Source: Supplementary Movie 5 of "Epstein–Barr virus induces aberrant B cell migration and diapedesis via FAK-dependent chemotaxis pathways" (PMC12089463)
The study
The authors infect human primary CD19+ B cells from peripheral blood with Epstein-Barr virus (EBV) in culture, embed them in a 3D collagen matrix, film them by time lapse microscopy and track single cells by hand. They compare infected cells with resting and stimulated uninfected B cells, and test the effects of seeding density, chemokines and inhibitors.

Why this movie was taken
It is the low-density condition. EBV-infected B cells were seeded at 3 x 10E4 cells/ml in bovine collagen I (1.5 mg/ml), ten times fewer than in the companion high-density movie (3 x 10E5 cells/ml). No added chemokine or inhibitor is mentioned for this movie. It is a single greyscale panel that looks like transmitted light; no fluorescent marker is described. Cells were kept at 37 °C on an Olympus Fluoview 1000, with one image per minute over 15 min (15 frames). No clock or scale bar is printed, and the scale is not given.

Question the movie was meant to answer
How do EBV-infected B cells behave in collagen when seeded sparsely: do they move, how far and how fast?

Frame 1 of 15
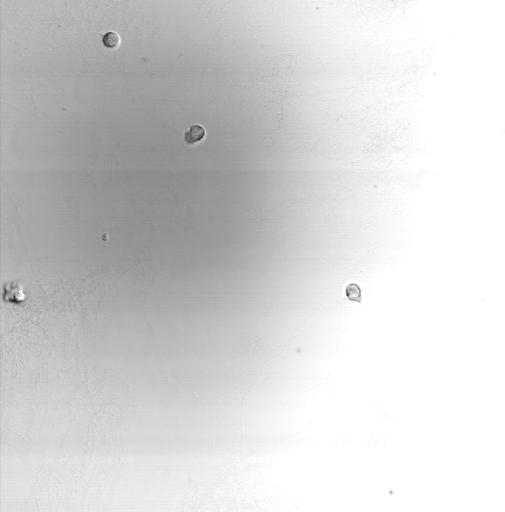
EBV-infected human B cells sit here in a collagen I mesh, with no visible contact between them, so whatever each does next is not driven by touching a neighbour in this plane; soluble signals could still reach them. From other work, EBV enters B cells through CD21, and its latent proteins, including EBNA2 and LMP1, turn a small resting cell into an activated, proliferating blast [PMC10758421] that tends to clump and secretes cytokines and chemokines. Lymphocytes in 3D collagen typically crawl in an amoeboid way: actin pushes out a front, myosin II contracts the rear, and the cell squeezes through pores with little need for strong adhesion [PMC10232366] or matrix digestion. The sparse seeding tests whether infected cells move without close neighbours; if motility depends on secreted signals or contact, dilution should weaken it.

At the start, three separate cells lie several cell diameters or more apart. The uppermost is nearly spherical, with no obvious polarity. The next is oval with a broad lobe on one side, and the third tapers to a small point, so both are probably polarised, though which end leads cannot be told from one frame. A fourth, lumpy body at the field's edge could be a small clump, a blebbing cell or a dying one. Shape only hints at motility; displacement must show it.

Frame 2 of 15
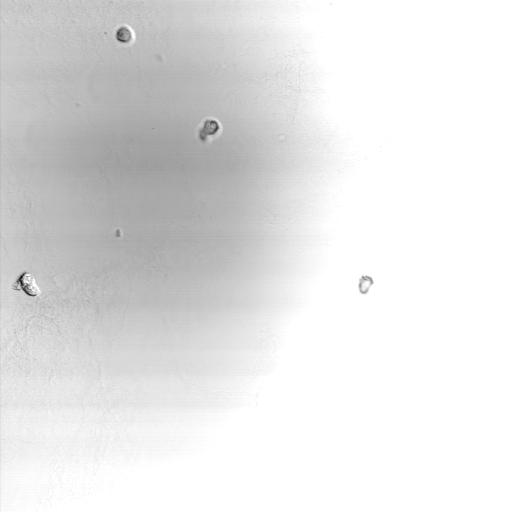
The infected cells are remodelling their surfaces within a minute, but they have hardly travelled. All of them shifted the same way, and so did the inert specks in the gel, so most of the displacement is stage or gel drift. Measured against the specks, the round cell stayed put and the lobed cell barely moved. The other two advanced at most about a quarter of a cell diameter, which their shape changes could partly explain.

The lobed cell has drawn its lobe into a longer extension beyond a narrower waist; with no travel yet, whether that end leads or trails is still open. The tapered cell has lost its point and now has an irregular, ruffled opposite end, so its polarity may be reorganising. The lumpy body has become elongated with fine projections on one side, making a dying cell less likely than my first note allowed. Actin protrusion and myosin contraction probably drive these changes, though focus also shifted slightly. Isolated cells can therefore deform actively; sustained crawling is not yet shown.

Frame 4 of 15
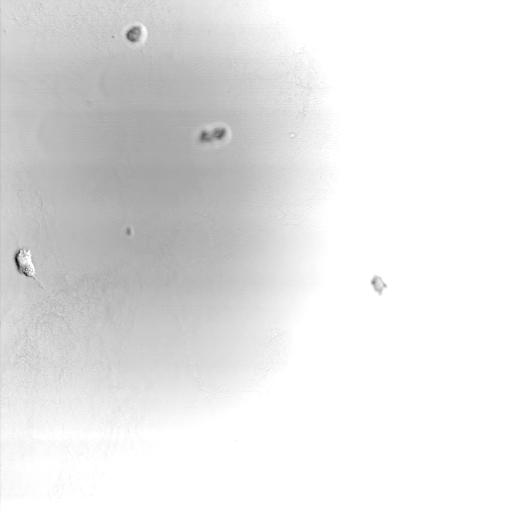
One EBV-infected cell is now crawling: the lumpy body of my first note is a polarised migrating cell, not a clump or a dying cell. Corrected for drift, its body advanced roughly four-fifths of a cell length in two minutes. It first spread two protrusions at the front, then lost one and followed the other, as if competing actin-rich fronts had resolved into one. Its rear narrowed into a thin tail whose tip stays near the former rear position, probably a retraction fibre still attached to collagen while myosin pulls the body forward.

The other cells differ. The round cell changed outline slightly without travelling. The formerly tapered cell pinched, then put out small points, with almost no net movement. The lobed cell stretched into two joined bodies and shifted about a third of its length; squeezing through a pore, two adherent cells or late division could each explain this, and blur hides the junction. Close neighbours are therefore not required for movement, but motility varies between cells.

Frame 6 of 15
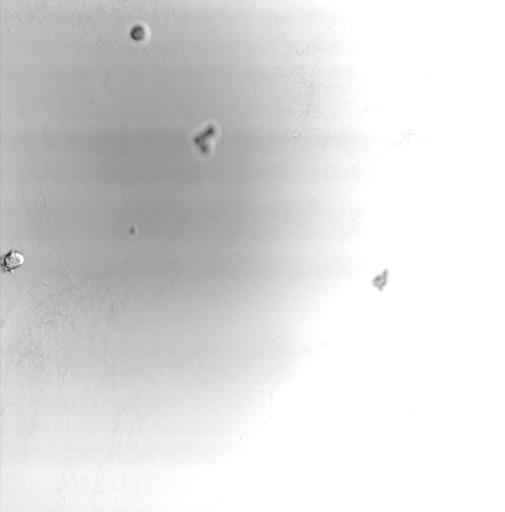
The crawling EBV-infected cell has released its rear and is repolarising. Within one minute it withdrew its thin tail and became compact with a broad bump in front. By the next minute it had turned roughly a right angle from its tail axis and pushed ruffled, spiky protrusions toward the field edge. Corrected for drift, its visible body moved about two-thirds of a cell diameter in two minutes, an underestimate because the edge cuts off its front. Myosin II contraction probably freed the tail before actin assembled a new front.

The two-part cell moved about a third to two-fifths of its length, stretching a narrow end and then bending into a V. This continuous folding favours one cell turning through gel pores over late division, though two adherent cells remain possible. The formerly tapered cell rounded, then put out points elsewhere with little net travel, and the round cell stayed put. Sparse cells thus reshape readily, but displacement needs a front that persists.

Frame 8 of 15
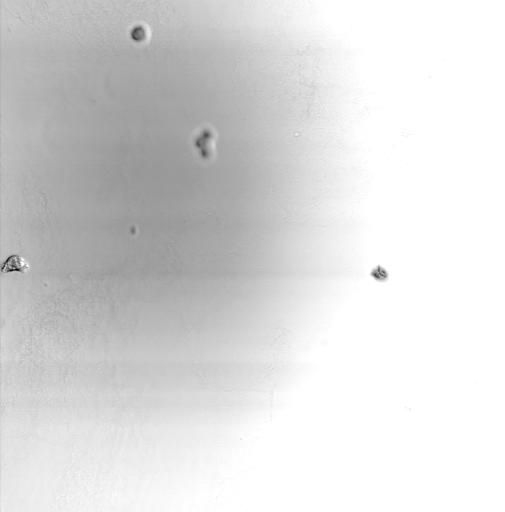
The crawling EBV-infected cell has abandoned the front it was building toward the field edge and is repolarising again. It first bent into a two-lobed shape with a ruffled edge-side end, then became a broad crescent with pointed corners, one directed away from the edge. Its body shifted only about a sixth of its length after drift correction. Probably actin growth moved to new sites while myosin tension drew the old front in; a collagen obstacle could also have turned it.

The formerly tapered cell now makes a real step. In the first minute it withdrew its rear points and put out a forked protrusion, advancing roughly two-fifths of a diameter; it then drew in and stalled. The V-shaped cell closed its arms, then became three-lobed, with little travel. Such rapid remodelling suits one deformable cell, though blur still allows adherent cells. The round cell remained still. Sparse cells thus seem to move in short steps separated by reorientation.

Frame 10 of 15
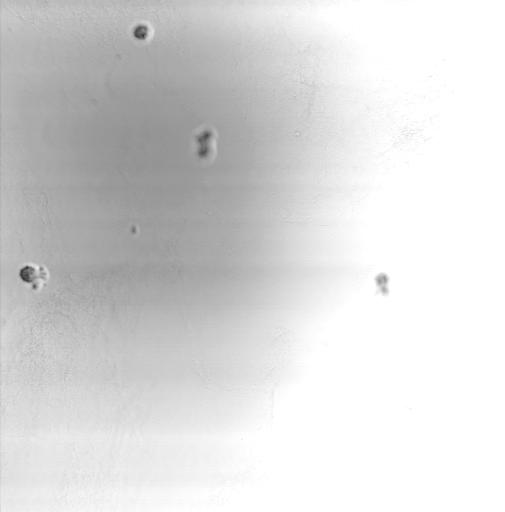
The crawling EBV-infected cell has reversed and is stepping back into the field, so its earlier stall was a reorientation. It first compacted, with a smooth front facing away from the edge, then formed a rounded, granular body behind several clear lobes. Corrected for drift, it advanced about three-quarters of a cell length, more in the first minute. The lobes could be actin-filled protrusions or pressure-driven blebs probing separate pores; transmitted light cannot distinguish them.

The formerly tapered cell has also reversed. It put out a small protrusion on the side opposite its earlier forked one, then became two-part with a narrow waist, its centre moving about half a diameter back the way it came. The new part is probably a front pushed through a pore ahead of the body. The three-lobed cell drew in its side lobe and straightened without clear travel, while the round cell barely shifted. Two isolated cells thus restart after pausing, and because both turn back, the distance they crawl can exceed their net displacement.

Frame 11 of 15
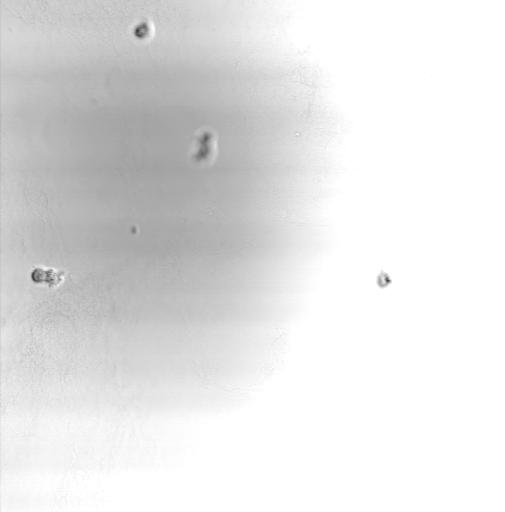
The crawling EBV-infected cell has now moved inward for three successive minutes, the first inward heading it has held, although its front keeps changing form. It advanced about two-fifths of a cell length this minute with no measurable drift; its front moved further than its rear, so the cell lengthened. The separate lobes have given way to one elongated body with a rounded rear, a pleated middle and a frayed front, and the side lobe has gone. Probably actin assembly has consolidated along one path while myosin II pulls the rear along, although the pleats could also be membrane folded by tight collagen pores.

The formerly tapered cell instead drew its two parts into one compact body with small points. It withdrew the lower part, the one it had just extended, while the upper body hardly moved, so it most likely abandoned a new front rather than released a rear. The bent cell reshaped its lower end with little travel. The round cell swelled into a blunt bulge on one side with almost no travel, its clearest asymmetry so far. Single cells thus differ in how long they hold polarity.

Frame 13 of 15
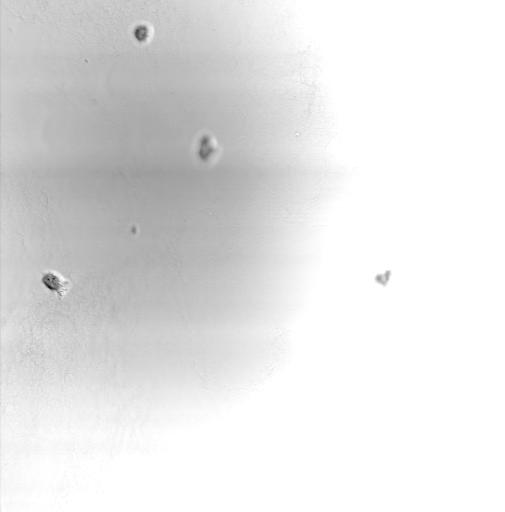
The crawling EBV-infected cell has collapsed its front and rebuilt one on a new heading, so its inward run was not steady. In the first minute, with the gel specks still, it drew in its frayed front and slid back about a quarter of a cell length as a compact, granular body. In the next minute it advanced about two-thirds of a length, its largest one-minute step so far, turning obliquely while still moving away from the edge, with a smooth rear and a splayed, spiky front. Probably contraction by myosin II reset polarity before actin pushed into other pores; a collagen obstruction could have forced the turn.

The formerly tapered cell stepped less than half a diameter, then returned and put out two arms, gaining almost no distance. The bent cell shortened into one body with a side bump, which again favours a single cell. The round cell drew its blunt bulge back in and became round again without clear travel, so that burst of protrusion did not become a step. Isolated cells remain active, but polarity often lasts only a few minutes or less, limiting net travel.

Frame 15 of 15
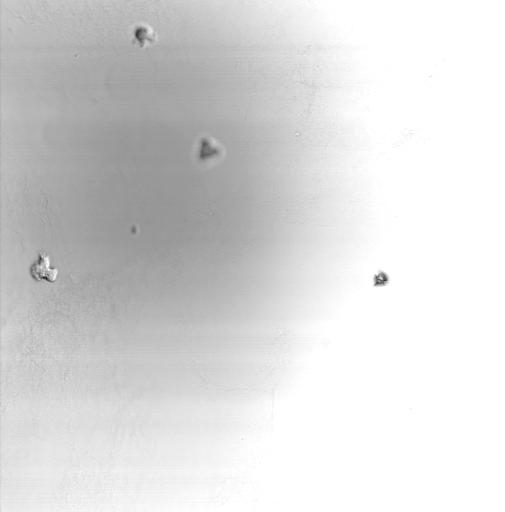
The round EBV-infected cell has broken its symmetry more strongly than in its earlier brief bulge. Within a minute it became elongated, with points at opposite ends, and it then put out two or more slender protrusions mainly from one side while its main body hardly moved. Its long stillness was therefore a resting state, not an inability to protrude; whether it can travel is still not shown. Because it lies far from its visible neighbours, contact is unlikely to be the trigger; a spontaneous burst of actin assembly is more probable, though soluble signals cannot be excluded.

The crawling cell reversed again. It first exchanged its spiky front for a smooth lobe beside a rounded, granular body, with little travel, then stepped about two-thirds of a cell length obliquely back toward the field edge as a three-lobed cell with a fine-tipped arm. The formerly tapered cell folded its arms into a compact body, and the bent cell became triangular; neither travelled far. Over 15 minutes, sparse infected cells do move, but through brief, often reversed steps that leave modest net displacement. Without a scale, I cannot give absolute speeds.

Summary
EBV-infected B cells embedded sparsely in collagen deform and move as single cells, probably by actin protrusion, myosin II contraction and squeezing through pores. No molecules are labelled, so that machinery is inferred from other work. The cells remodelled within the first minute. The most active cell polarised and crawled by 3 min, trailing a thin tail that was gone by 4 min; a small dot then stayed fixed in the gel on the tail's former line, perhaps an attachment point or a shed remnant. The cell turned toward the field edge, stalled by 7 min, crawled inward from 8 to 10 min, slipped back, stepped inward again at 12 min and reversed at 14 min. The bent cell extended its lobed end first and drew its rear after it, making most of its net travel by 6 min, then folded, shortened and became triangular. The tapered cell stepped to and fro from 6 to 13 min and largely returned. The round cell stayed nearly still, bulged briefly at 10 min and put out stronger protrusions at 13 to 14 min. Motility therefore varies between cells, and front persistence and turning, as well as activity, determine net travel.

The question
Partly answered. Sparse infected cells move without touching neighbours, after subtracting drift measured from gel specks. Followed minute by minute, the crawler's centre covered about five cell lengths but ended about 0.6 of a length from its start; the edge hid part of it near frames 6 to 8, and shape changes inflate the path. The bent cell ended just over one length away, the tapered cell about a third of a diameter and the round cell about a fifth. If the round cell is 10 to 12 µm wide, an assumption, the crawler averaged very roughly 6 µm/min and the bent cell about 2 µm/min. In the companion movie of resting B cells, 44 tracked cells stayed mostly round and ended a median of about an eighth of a diameter from their start. Four cells and no scale cannot establish a population speed, and the crowded high-density movie could not be tracked well enough here to test a density effect.

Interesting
1. The vigorous crawler gained less net distance than the slower bent cell: net displacement was about an eighth of its path, against about three-quarters for the bent cell. Speed and directional persistence may be controlled separately. I am fairly sure of the contrast, but it rests on two cells. Longer 3D tracking of many cells, comparing speed with turning, would test it.

2. The crawler repeatedly dismantled fronts and reversed (frames 6 to 15), and the tapered cell abandoned a newly extended front (frames 10 to 11). This could be internally unstable polarity or obstruction by collagen. The reversals are clear; the cause is not. Imaging F-actin and myosin II together with collagen reflection, in gels of different pore size, would separate these.

3. The round cell switched from quiet to protrusive late, without visible contact. It may be a slow-cycling state, a different infection stage, or a response to soluble signals or light. A brief bulge in frame 11 came first and the switch is clear in frames 14 and 15, but whether migration follows is unknown. Longer imaging with an EBNA2 or LMP1 reporter, varied light dose and medium exchange would test these.

